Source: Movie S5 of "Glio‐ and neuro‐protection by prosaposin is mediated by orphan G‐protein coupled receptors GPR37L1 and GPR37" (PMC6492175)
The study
The authors use cultured rat astrocytes and neurons to test whether the peptide prosaposin (PSAP) and its short mimetic TX14(A) act through two related receptors, GPR37L1 and GPR37.

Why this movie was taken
It is the vector control in a set of scratch assays comparing full medium, PSAP-depleted medium, depleted medium plus TX14(A), and the last with both receptors knocked down. Primary Wistar rat astrocytes, in PSAP-depleted medium with 100 nM TX14(A), carry an adenoviral vector expressing EmGFP and a microRNA predicted to target no known vertebrate gene. A standardised scratch, 700-800 µm wide, was made in the monolayer and imaged hourly in an IncuCyte system. Single panel; the printed clock runs from day 0, 0:00 to day 2, 0:00. Scale bar 200 µm; field 1.03 x 1.07 mm. The paper does not explain the orange; it is probably a software overlay marking cell-covered area, with grey uncovered, and not the EmGFP signal.

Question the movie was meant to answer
What, if anything, do control-vector astrocytes do at and around the scratch over two days in this medium?

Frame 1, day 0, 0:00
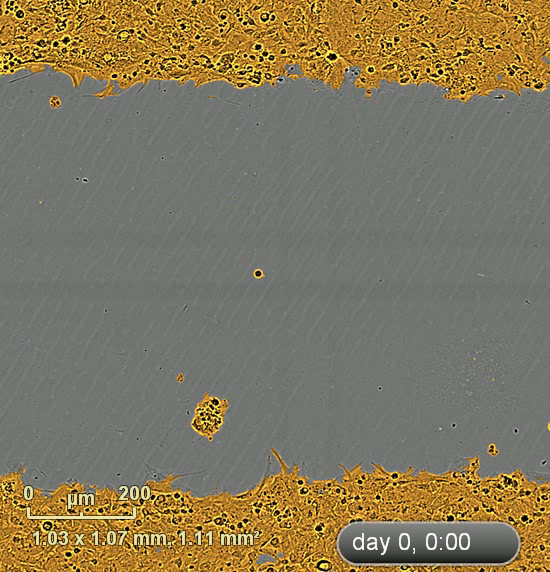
The system is two halves of a primary rat astrocyte monolayer, cut apart moments ago. In a confluent sheet, astrocytes hold one another through adherens and gap junctions, and a scratch gives the cells at the edge a free side. In other scratch studies, edge astrocytes respond by polarising through integrin and Cdc42 signalling, extending long microtubule-rich protrusions and moving into the space, with some contribution from division. Here TX14(A) replaces the depleted prosaposin, and because the control microRNA should leave GPR37L1 and GPR37 intact, the movie tests what astrocytes do when peptide and receptors are both present.

At time zero the wound is fresh and open: the two sheets face each other across roughly 700-750 µm of almost cell-free substrate. Both sheets are nearly confluent, and their margins are ragged, with a few short spikes and thin strands. These are probably processes torn or stretched by the scratch, since a single frame cannot show growth. A compact clump of cells about 75 µm across and a few rounded bodies remain in the gap; the clump could reattach and spread, or be lost. The many round bodies on the sheets could be dead or loosely attached cells, or microglia, which commonly persist on and under primary astrocyte monolayers (PMC3419615); one frame cannot separate these.

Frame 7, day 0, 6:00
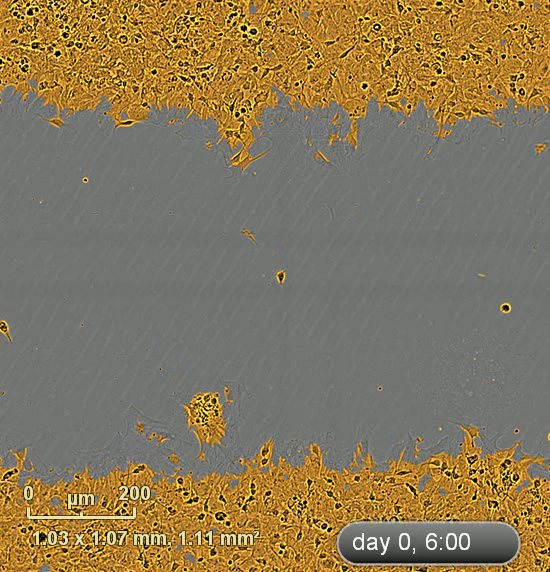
Astrocytes along both cut edges have turned toward the wound and begun moving in, with little net advance during the first hour or two and faster protrusion from about 3 h. Such a lag fits the time needed to build new adhesions and polarise the cytoskeleton, which this movie does not show. By 6 h, thin lamellae and processes fringe both margins, largely missed by the overlay, so it understates the advance. Most of the edge has gained only tens of micrometres, but one group on the upper side has gained about 150 µm and stands roughly 100 µm ahead of the neighbouring dense margin. These leaders still trail a column of neighbours, suggesting that cell contacts hold during collective movement.

The stranded clump has spread, sending lamellae and a process toward the lower sheet, so it is attached and alive. A round body in mid-gap also proved alive: it repeatedly elongated and rounded, then apparently moved about 40 µm within an hour. That agility suggests a contaminating microglial cell, though its identity is unconfirmed.

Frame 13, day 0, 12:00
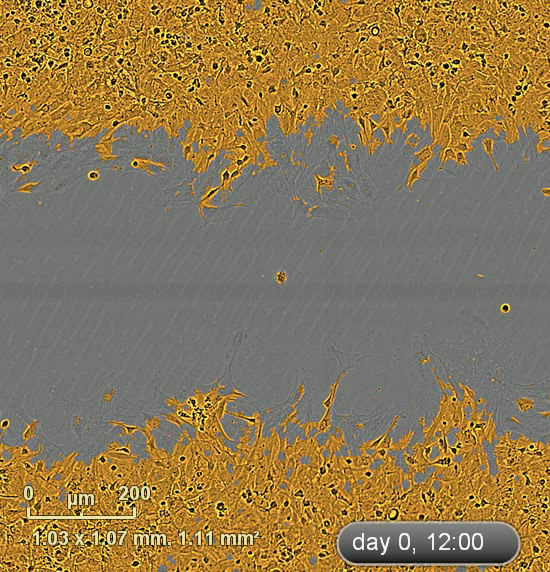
Astrocytes from both sheets are now in sustained migration, with long leading processes well ahead of a slower sheet. The most advanced tips have gained roughly 100-150 µm since 6 h, about 15-25 µm/h, while the dense margins have moved only some 40-60 µm. The lower side, slow at first, now has several elongated leaders with fan-shaped tips, as expected if protrusion pulls on new adhesions while rear contacts hold. The upper sheet behind them is drawn along: cells just behind its original edge shift about 20 µm toward the wound in these 6 h, and cells farther back only about 9 µm. That graded shift fits followers being stretched or pulled forward, though force is not measured and division among them is not excluded. Front cells that seem to thin out at 12 h still show broad lamellae, so this is missed detection, not retreat.

The clump has linked up with the lower sheet from about 9 h and is loosening into elongated cells. At the upper front, a migrating cell reached a stationary round body, and by 12 h a larger rounded cell sits there, possibly entering mitosis, engulfing debris or detaching.

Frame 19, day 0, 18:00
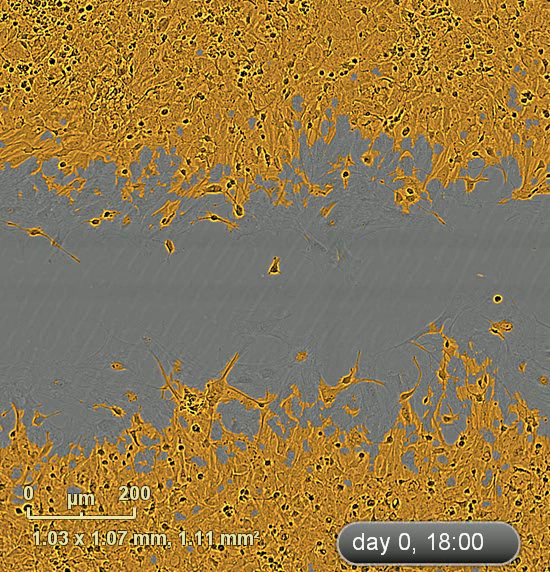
The astrocytes keep closing the wound from both sides, but now as broad fronts rather than a few runners. The upper dense margin gains roughly 50 µm, the lower less, and thin lamellae join into a nearly continuous fringe, leaving about 100-150 µm of bare substrate at the narrowest points and some 220 µm at a typical one. Nuclei are visible inside the fringe, especially beside the clump, so it is made of whole, very flat astrocytes and not only of processes reaching out from the dense sheet. Leaders stall: one upper cell throws out a long process with a fan-shaped tip by 14 h, brings its body forward by 15 h, then turns along the front as neighbours catch up. A lower leader extends and retracts for little net gain, probably because its new adhesions did not hold.

The rounded cell at the upper front elongates by 13 h, and two small cells lie there by 14 h. This suggests mitosis, though a neighbour could have crawled in. Smaller, faster cells scout ahead, and the mid-gap cell elongates again.

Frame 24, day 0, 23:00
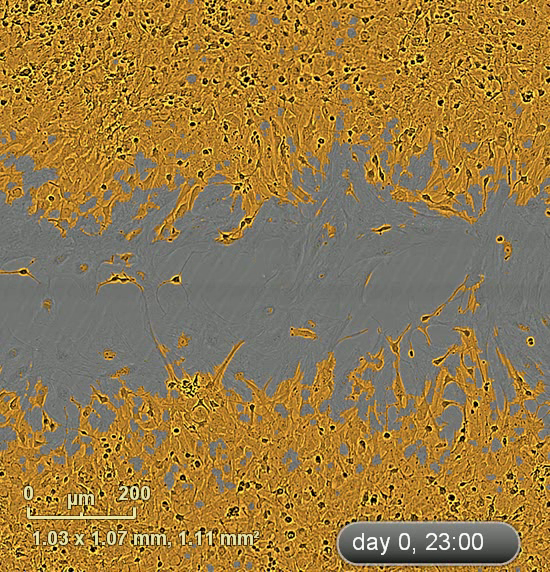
Astrocytes from the two sheets have now begun to meet, so the wound is shifting from advance into open space to joining. Since 18 h both dense margins have gained roughly 50-60 µm, about 10-12 µm/h. Ahead of them, flattened astrocytes with visible nuclei occupy much of the gap and seem to bridge it on the clump's side, leaving pockets of bare substrate. A slender process from the clump, now absorbed into the lower sheet, reaches a small elongated cell that lies beside a branched one from the upper side. In other cultures such meetings let cells rebuild junctions and slow protrusion; neither shows here yet.

One lower leader extends a process of about 100 µm while its body barely moves, so reach and body movement remain separate steps. Along the upper front, several astrocytes lie parallel to the edge.

The mid-gap cell becomes two-lobed at 19 h and apparently two bodies by 20 h, which then disperse. Division is possible, but no rounding was caught. Toward the other side, a flattened astrocyte's nucleus advances about 140 µm behind its fan of lamella, nearly 30 µm/h. A round body just ahead of it travels about 110 µm the same way, apparently carried or pushed by that cell.

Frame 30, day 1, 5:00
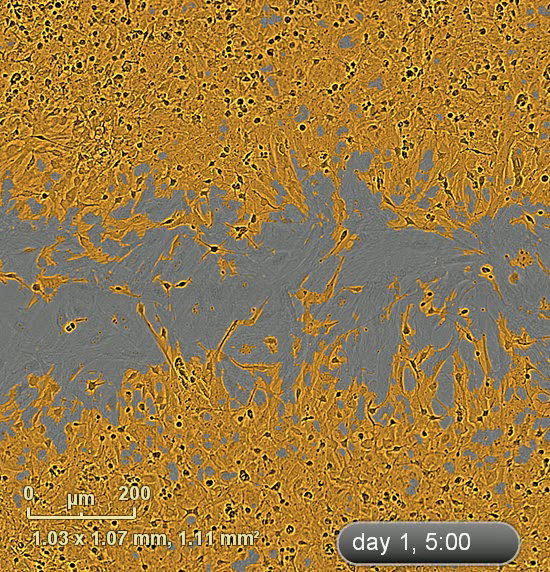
Astrocytes are now closing the wound mainly by joining across it and filling the pockets between contacts. Clearly bare substrate falls from about a sixth of the original gap at 23:00 to about a twentieth by 5:00. At 0:00 a spindle-shaped cell links the two fronts, but by 1:00 it has moved or flattened, so that contact did not visibly hold. Beside it, flat cells arc around an oval of bare substrate. The oval shrinks hour by hour and is mostly covered by 5:00. Nuclei lie within the arcs, so whole flattened cells close it, their bodies following close behind their lamellae.

Both dense margins advance by roughly 30-45 µm across much of the wound. On the side away from the clump, the lower group is faster, and its elongated cells gain up to about 80-100 µm. At mid-wound an upper cell pushes forward by 4:00 and nearly meets this group. From the former clump, one process thickens as cell bodies stretch along it, while another reaches about 90 µm farther. Meeting has not visibly halted migration.

Round bodies with straight tails appear briefly at 2:00-3:00. They are probably motile microglia-like cells, but hourly frames cannot confirm identity.

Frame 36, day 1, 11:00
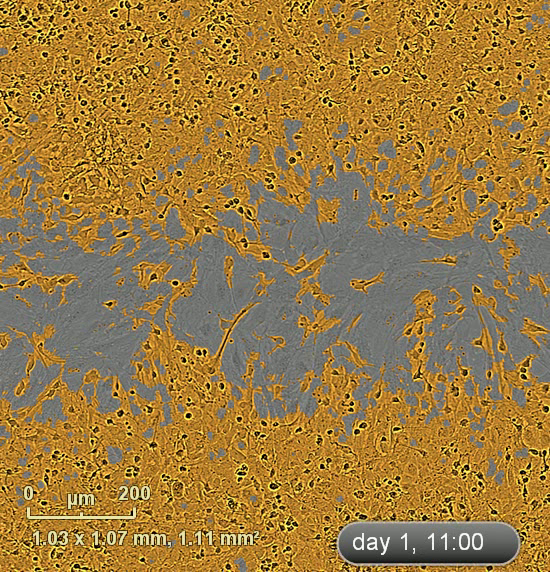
Astrocytes have probably shifted from invading the wound to covering it as a thin, flattened layer. Fine streaks, overlapping lamellae and scattered nuclei now fill nearly the whole gap, including the side that still looked smooth at 5:00, and only a few per cent of the original gap still looks bare. The overlay misses these flat cells and makes the wound look much more open than it is. Until 10:00 both dense margins keep gaining, roughly 20-50 µm over most of the wound, except along the upper edge away from the clump, which gains about 10 µm. The apparent retreat of the lower margin at 11:00 comes with a sudden loss of detected area, so it is not evidence that the cells pulled back or stalled. Crowding and junctions are not measured here.

Near the former clump, an upper cell's long process meets the tip of the clump's curved process at 9:00 but has withdrawn by 10:00-11:00, while a broken chain of cells nearly links the fronts. The curved process persists without clear net extension. A rounded body at mid-wound is double at 6:00 and two separated bodies by 7:00, suggesting division, though two motile cells could look the same. A slender cell apparently travels along the gap from 9:00, probably over flattened neighbours.

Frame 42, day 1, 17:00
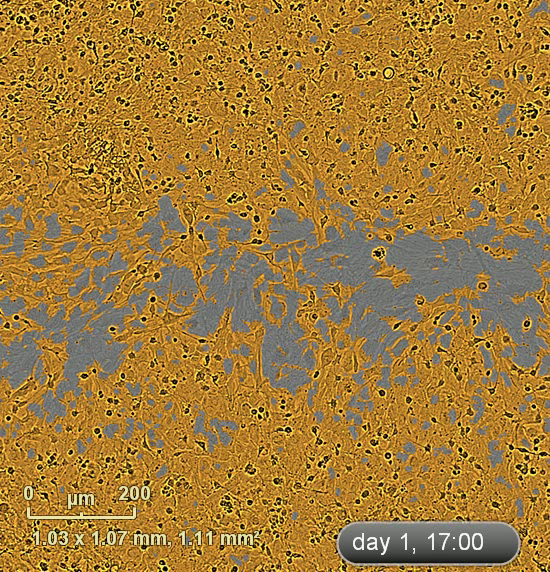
Astrocytes are now thickening the flat layer across the wound, and textured cells join the two sheets in several places. On the side of the former clump, obliquely aligned cells from the upper sheet thicken from 13:00 and meet the clump's outgrowth by about 15:00-16:00; the upper dense margin there ends roughly 40-60 µm ahead of where it stood at 10:00. The lower margin appears to jump by 50-80 µm from 11:00, but much of this is flat cells becoming detectable again by 13:00, and its real advance since 10:00 is probably nearer 10-35 µm. The upper sheet fills its deepest notch, but its adjoining straight edge barely moves.

The clump's long curved process persists to 15:00, then shortens and broadens, so the cell has probably retracted it or spread around it. At mid-wound, a rounded body stays almost in place from 13:00 to 16:00 and by 17:00 has a dark core ringed by small lobes. Such long rounding could be delayed mitosis, death or debris-laden phagocytosis; nothing here separates these. Near the clump's outgrowth, a small round cell about 10 µm across also stays rounded and almost in place throughout.

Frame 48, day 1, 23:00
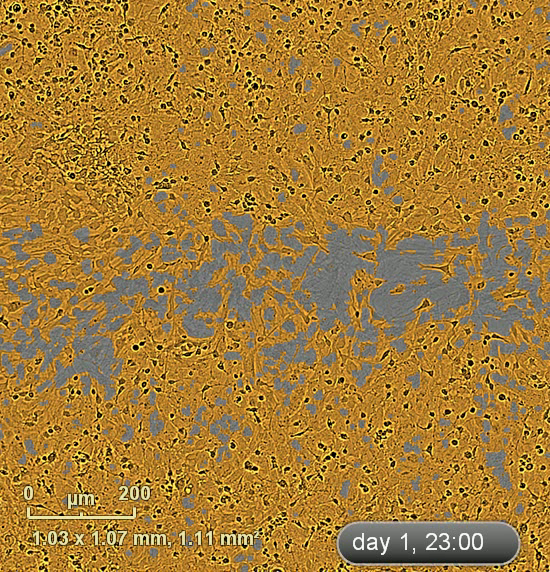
Astrocytes are consolidating the bridge across the wound: the flat layer already there thickens and gains texture, while the upper dense margin still advances most on the side of the former clump, by roughly 50-65 µm. There and at mid-wound, cells now form a nearly continuous mesh between the sheets. From about 20:00 a column of cells also extends from the lower sheet into the remaining smooth area, and farther along another joins both fronts by 23:00. The upper edge beside that area gains only about 10 µm, and its faint streaks suggest flattened cells rather than bare substrate. This fits reduced free edge, though contact inhibition is not shown.

Small branched cells change shape and position there within an hour, probably microglia or glial progenitors on top of flattened astrocytes. The mid-wound body that was lobed at 17:00 becomes two dark bodies at 18:00 and is replaced by elongated cells by 19:00, so division or respreading fits better than death.

Detected gaps come and go even inside the intact sheets, so fluctuating pockets are not evidence of reopening.

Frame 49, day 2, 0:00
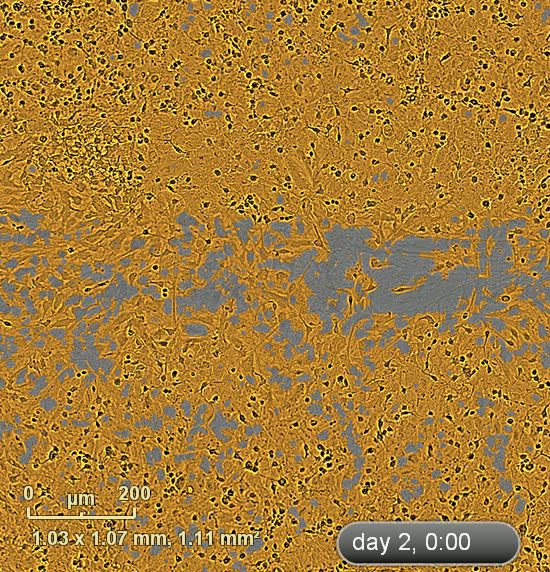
Astrocytes end the two days having covered most, probably nearly all, of the wound with a thin layer, and the two sheets stay joined. In this last hour the pockets around the former clump become smaller and more broken up, probably as cells spread and overlap. Some of this is detection flicker, since gaps also shift within the intact sheets. The smooth area on the other side persists at roughly 180 by 150 µm, its faint streaks still suggesting flattened cells, while the small cells on it change shape and position.

Near the clump's outgrowth, the small round cell that had stayed rounded for about 12 hours is replaced almost in place by two equal, touching bodies, and a nearby pair becomes elongated. These could be divisions, but the first cell is only about 10 µm across and its rounding was far longer than an ordinary mitosis. It may be a microglial cell or glial progenitor lying on the layer, so it is weak evidence that astrocyte division contributed to closure. Contaminating microglia do proliferate strongly in such cultures (PMC3419615).

Control-vector astrocytes can therefore migrate, join and fill the wound in this medium. Whether TX14(A) and its receptors drive that cannot be read from this movie alone.

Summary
The cut gave confluent astrocytes a free edge, and they closed the wound by migrating in from both sides as very flat cells, with the dense sheets following. At day 0, 0:00 two sheets faced a gap of about 700-750 µm. After little net advance for an hour or two, protrusion quickened from about 3 h. By 12:00, leaders with fan-shaped tips ran ahead of slower dense sheets, whose own cells also shifted toward the wound. Leaders stalled or turned by 18:00 as neighbours formed broader fronts, and the sheets began to meet around 23:00. Clearly bare substrate fell to about a twentieth of the original gap by day 1, 5:00 and a few per cent by 11:00, as flattened cells with visible nuclei filled it. This layer then thickened, and the dense margins kept closing slowly, except where part of the upper edge stalled. By day 2, 0:00 the sheets were broadly joined, leaving one smooth area with streaks suggesting flattened cells. Migration and spreading clearly led closure; a few division-like events were seen, but several involved small cells that may not be astrocytes. Polarity signalling and junction rebuilding are known from other work, not shown here.

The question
Control-vector astrocytes do respond: they migrate into the scratch from both sides, meet, and cover most, probably nearly all, of it within two days. The movie answers this descriptive question clearly. Day 0, 0:00 shows the open wound, 12:00 the invasion, day 1, 5:00 the joining, and day 1, 17:00 and day 2, 0:00 the filling. Exact closure is only partly answered, because the overlay misses thin cells and its detection fluctuates, most clearly at day 1, 11:00. This movie alone cannot show that TX14(A), GPR37L1 or GPR37 drives migration. In the companion movies, the overlay ends up marking about 84% of the original gap here and 87% with TX14(A) and no vector, but only about 22% in depleted medium and 11% after double knockdown. The vector control thus behaves like uninfected cells with TX14(A), and the contrast fits a role for peptide and receptors. It is one movie per condition, and flat cells missed by the overlay also enter the gap in the two slow cultures. EmGFP is not visible, so which cells carry the vector is unknown.

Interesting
First, very flat astrocytes, nuclei included, cover the gap many hours before the dense, textured sheet reaches it, and the upper edge stalls beside the last smooth area. Contact with a thin layer may remove the free edge and slow the cells behind. I am fairly sure of the order, but not of the cause. Membrane- and nucleus-labelled live imaging, with N-cadherin staining or blockade, would test it.

Second, small round or branched cells move quickly over the wound, and one stayed rounded for about 12 hours before becoming two. They could be microglia, which often contaminate and proliferate in such cultures (PMC3419615), or glial progenitors. Counts of small dark bodies on the sheets show no consistent rise. The motility is fairly certain, identity is not. Iba1, NG2 and GFAP staining, EdU and a death dye would separate these.

Third, the stranded clump reattached, spread by 6:00 and joined the lower sheet, and its outgrowth helped bridge the gap. Cell islands may speed local closure. The event is clear, but any speeding effect is a guess from one example; patterned islands in matched scratches would test it.

